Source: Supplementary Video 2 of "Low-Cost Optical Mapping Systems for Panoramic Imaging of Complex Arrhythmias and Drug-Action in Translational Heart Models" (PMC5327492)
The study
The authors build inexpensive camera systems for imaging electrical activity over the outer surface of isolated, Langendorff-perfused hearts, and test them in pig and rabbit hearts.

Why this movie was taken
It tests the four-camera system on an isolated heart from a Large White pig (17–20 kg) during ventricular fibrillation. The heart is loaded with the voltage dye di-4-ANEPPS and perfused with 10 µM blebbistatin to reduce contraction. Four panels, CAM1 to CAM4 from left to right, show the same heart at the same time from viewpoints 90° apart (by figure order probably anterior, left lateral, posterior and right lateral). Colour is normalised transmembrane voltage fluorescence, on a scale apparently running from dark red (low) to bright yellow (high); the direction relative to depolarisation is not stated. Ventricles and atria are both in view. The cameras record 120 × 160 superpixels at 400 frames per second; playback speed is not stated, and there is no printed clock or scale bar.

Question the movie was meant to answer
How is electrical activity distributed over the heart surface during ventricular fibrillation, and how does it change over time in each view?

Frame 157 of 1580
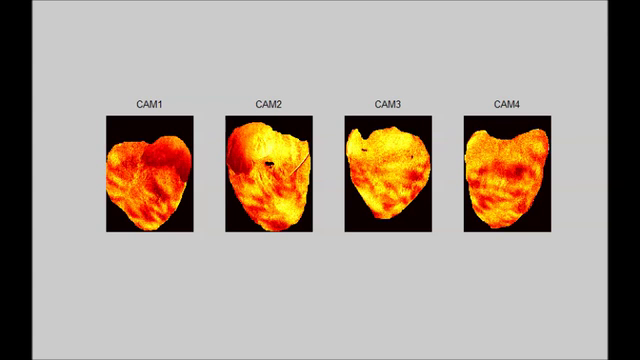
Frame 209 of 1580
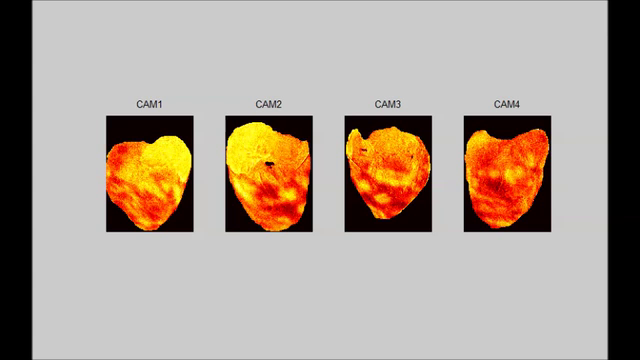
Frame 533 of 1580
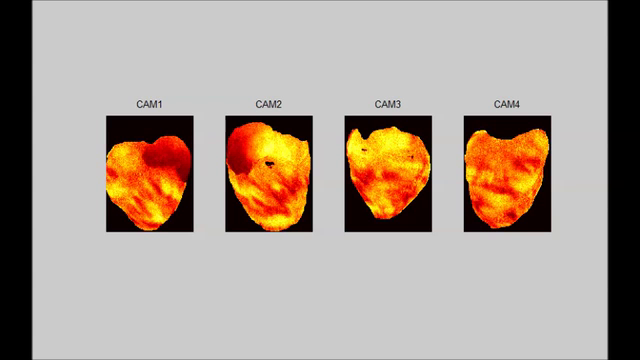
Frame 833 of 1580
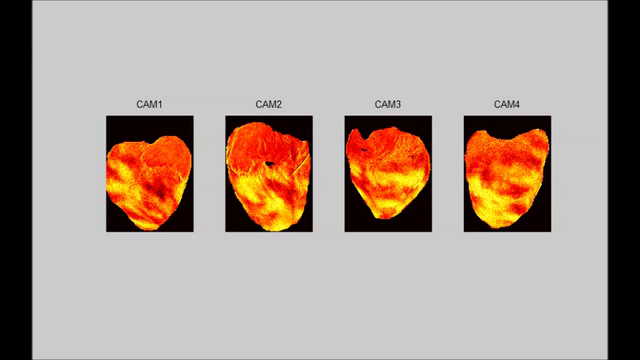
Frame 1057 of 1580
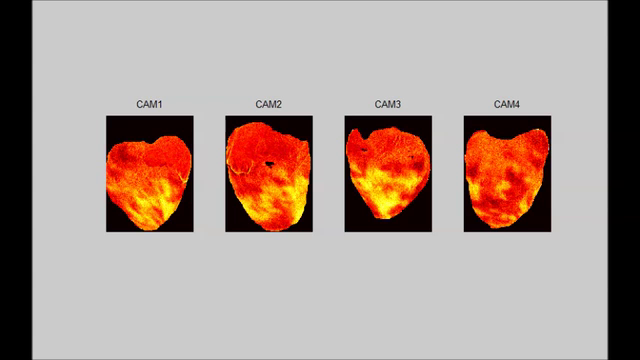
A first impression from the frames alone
Atria fire organised beats at about three ventricular cycles, with one pause of about five, while the ventricles fibrillate. Seen: six whole-appendage waves cross near frames 163, 538, 751, 961, 1186 and 1408, all entering from the posterior base. The gaps are about 375, 213, 210, 225 and 222 frames. With ventricular cycles of 66-78 frames, these are close to 5, 3, 3, 3 and 3 ventricular cycles. Known: the AV node conducts slowly and decrementally, impulses can penetrate it without emerging, and the paced recording shows a ventricular stimulus followed by an atrial wave about 204 ms later. Inference: the node is filtering fibrillation impulses in the reverse direction. The 210-frame gaps fit 76-frame cycles poorly (2.8 cycles), so whole-number ratios are suggestive only. An atrial focus with exit block remains possible.

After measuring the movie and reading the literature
Atria keep orderly beats while ventricles fibrillate
While the ventricles of one pig heart fibrillated, the atria fired six separate, orderly beats about every 265-280 ms with one 470 ms pause, and all six followed the path seen when paced ventricles drove the atria backwards, so fibrillation is probably leaking upward through a connection that passes only some impulses.

A fibrillating ventricle produces a storm of waves. Do the atria above it join in, keep their own rhythm, or receive only some of it? This movie favours the last, but the connection itself is unseen: there is no His recording, no node ablation and no sinus map, and a search for ventricular waves that predict atrial beats gave no significant link against permuted onsets and one borderline measure against a renewal null.

What is seen is clear. In one fibrillation recording the atria fire six discrete action potentials separated by flat rest, at intervals of 377, 210, 212, 225 and 223 frames. The 400 ms pacing control supplies the clock, 321 frames per cycle, so the intervals are about 470 ms once and then 262-280 ms. Ventricular cycles have regional medians of 85-99 ms.

The strongest evidence is a comparison the first reader did not make. When the ventricles of this heart are paced, the atria follow 5 of 5 beats, first seen about 208 ms after the stimulus. All six fibrillation beats copy that retrograde map pixel by pixel (Spearman 0.973-0.981, differences mostly within 5 ms). They enter the visible atria by the same door. They are far faster than sinus recovery (Fig 3a), and the appendage rests at least 145 ms before each beat, so its own recovery is not the bottleneck.

A second preparation shows the path failing. With ventricles paced at 250 ms (Video 5), the atrial delay goes from 116 to 148 frames, a beat is dropped, and the delay resets to 122: the signature of 3:2 retrograde Wenckebach. That is one cycle, and the extrapolated earlier beat fits it only roughly. In fibrillation (Video 6) three atrial beats come at intervals of 232 and 408 frames, in the same order over the atrium. The rabbit movie was unreadable.

The first reader's 3:1 and 5:1 ratios are not supported. They depend on which ventricular site is used, and simulated intervals fit as well 45% of the time.

I commit to filtered retrograde conduction through the AV junction (about 78%) for these recordings. The main rival is a fast junctional focus sharing the same exit (12%), which map identity cannot exclude. Naming the AV node is inference.

The paper neither reports nor plots this: its fibrillation traces are ventricular and Fig 4 stops at 75 ms, before the atrial wave. The nearest paper opened models the same filter working downward in atrial fibrillation. Retrograde block and nodal filtering are established, so this is a clear new case of a known kind.

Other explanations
1. Automatic or triggered focus in the AV junction or coronary sinus region, dissociated from the ventricles (about 12%). For: same exit, same map; four intervals of 210-225 frames are fairly regular; no significant ventricular phase link. Against: far faster than sinus; the same exit in the second preparation is demonstrably driven by the paced ventricle; the 377-frame pause is not twice 210-225.
2. Retrograde accessory pathway (about 5%). For: same map. Against: long delay (about 208 ms) and Wenckebach-like lengthening favour nodal tissue, though decremental pathways exist.
3. Sinus rhythm (about 2%). Against: rate; identity with the paced retrograde map. No sinus map to compare.
4. Atrial tachycardia or re-entry elsewhere (about 2%). Against: flat diastole and the same map.
5. Optical artefact (under 1%). Against: action-potential shape, four cameras.
6. Fixed 3:1 and 5:1 block, as first written: not supported; site-dependent and no better than chance.

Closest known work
Nearest opened: PMC10036810 (passages read), a rabbit AV-node model with filtering of fast atrial rhythms, Wenckebach periodicity and retrograde conduction curves. Same principle; in the passages read the fibrillation is atrial and the filter works downward, in a model. Left as new: an optical recording of the atria during ventricular fibrillation, with beat-by-beat map identity to paced retrograde beats.
PMC5327492 (source, passages read): same recordings, atria not analysed.
PMC7264405 (passages read): optical mapping of rabbit VF; passages on atria and retrograde do not address atrial rhythm in VF.
PMC5120008 (search text only): ventricular tachycardia with 1:1 retrograde conduction; not VF.
PMC10154624 (search text only): AV-node delay in rabbit by optical mapping; not VF.
Nine searches found no optical map of atrial activation during VF, but they cover only openly licensed titles and abstracts and miss older electrophysiology. From general knowledge, retrograde Wenckebach and concealed AV conduction are textbook, and atrial activity dissociated from or intermittently driven by VF is familiar; no specific paper was tested.

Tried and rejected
Whole-number block: no better than chance. Ventricular phase clustering: a first run peaked at a likely atrial pixel (224,34), showing the measure detects a locked signal; ventricular pixels alone gave no significant result against permuted intervals and one borderline measure of three against a renewal null. High-agreement patches (CAM1 upper RV, CAM3 base) may be chance or scattered atrial light. Atrial recovery as the limit: rejected. Rabbit VF as a repeat: unusable. My first draft called the Video 5 delays "from the nearest prior LV upstroke", which was wrong for the second LAA beat (nearest is frame 469); corrected by timing the earliest atrial base, which also revealed the third atrial wave at frame 767. A check's between-beat correlation returned no value because of missing pixels; replaced by a check.

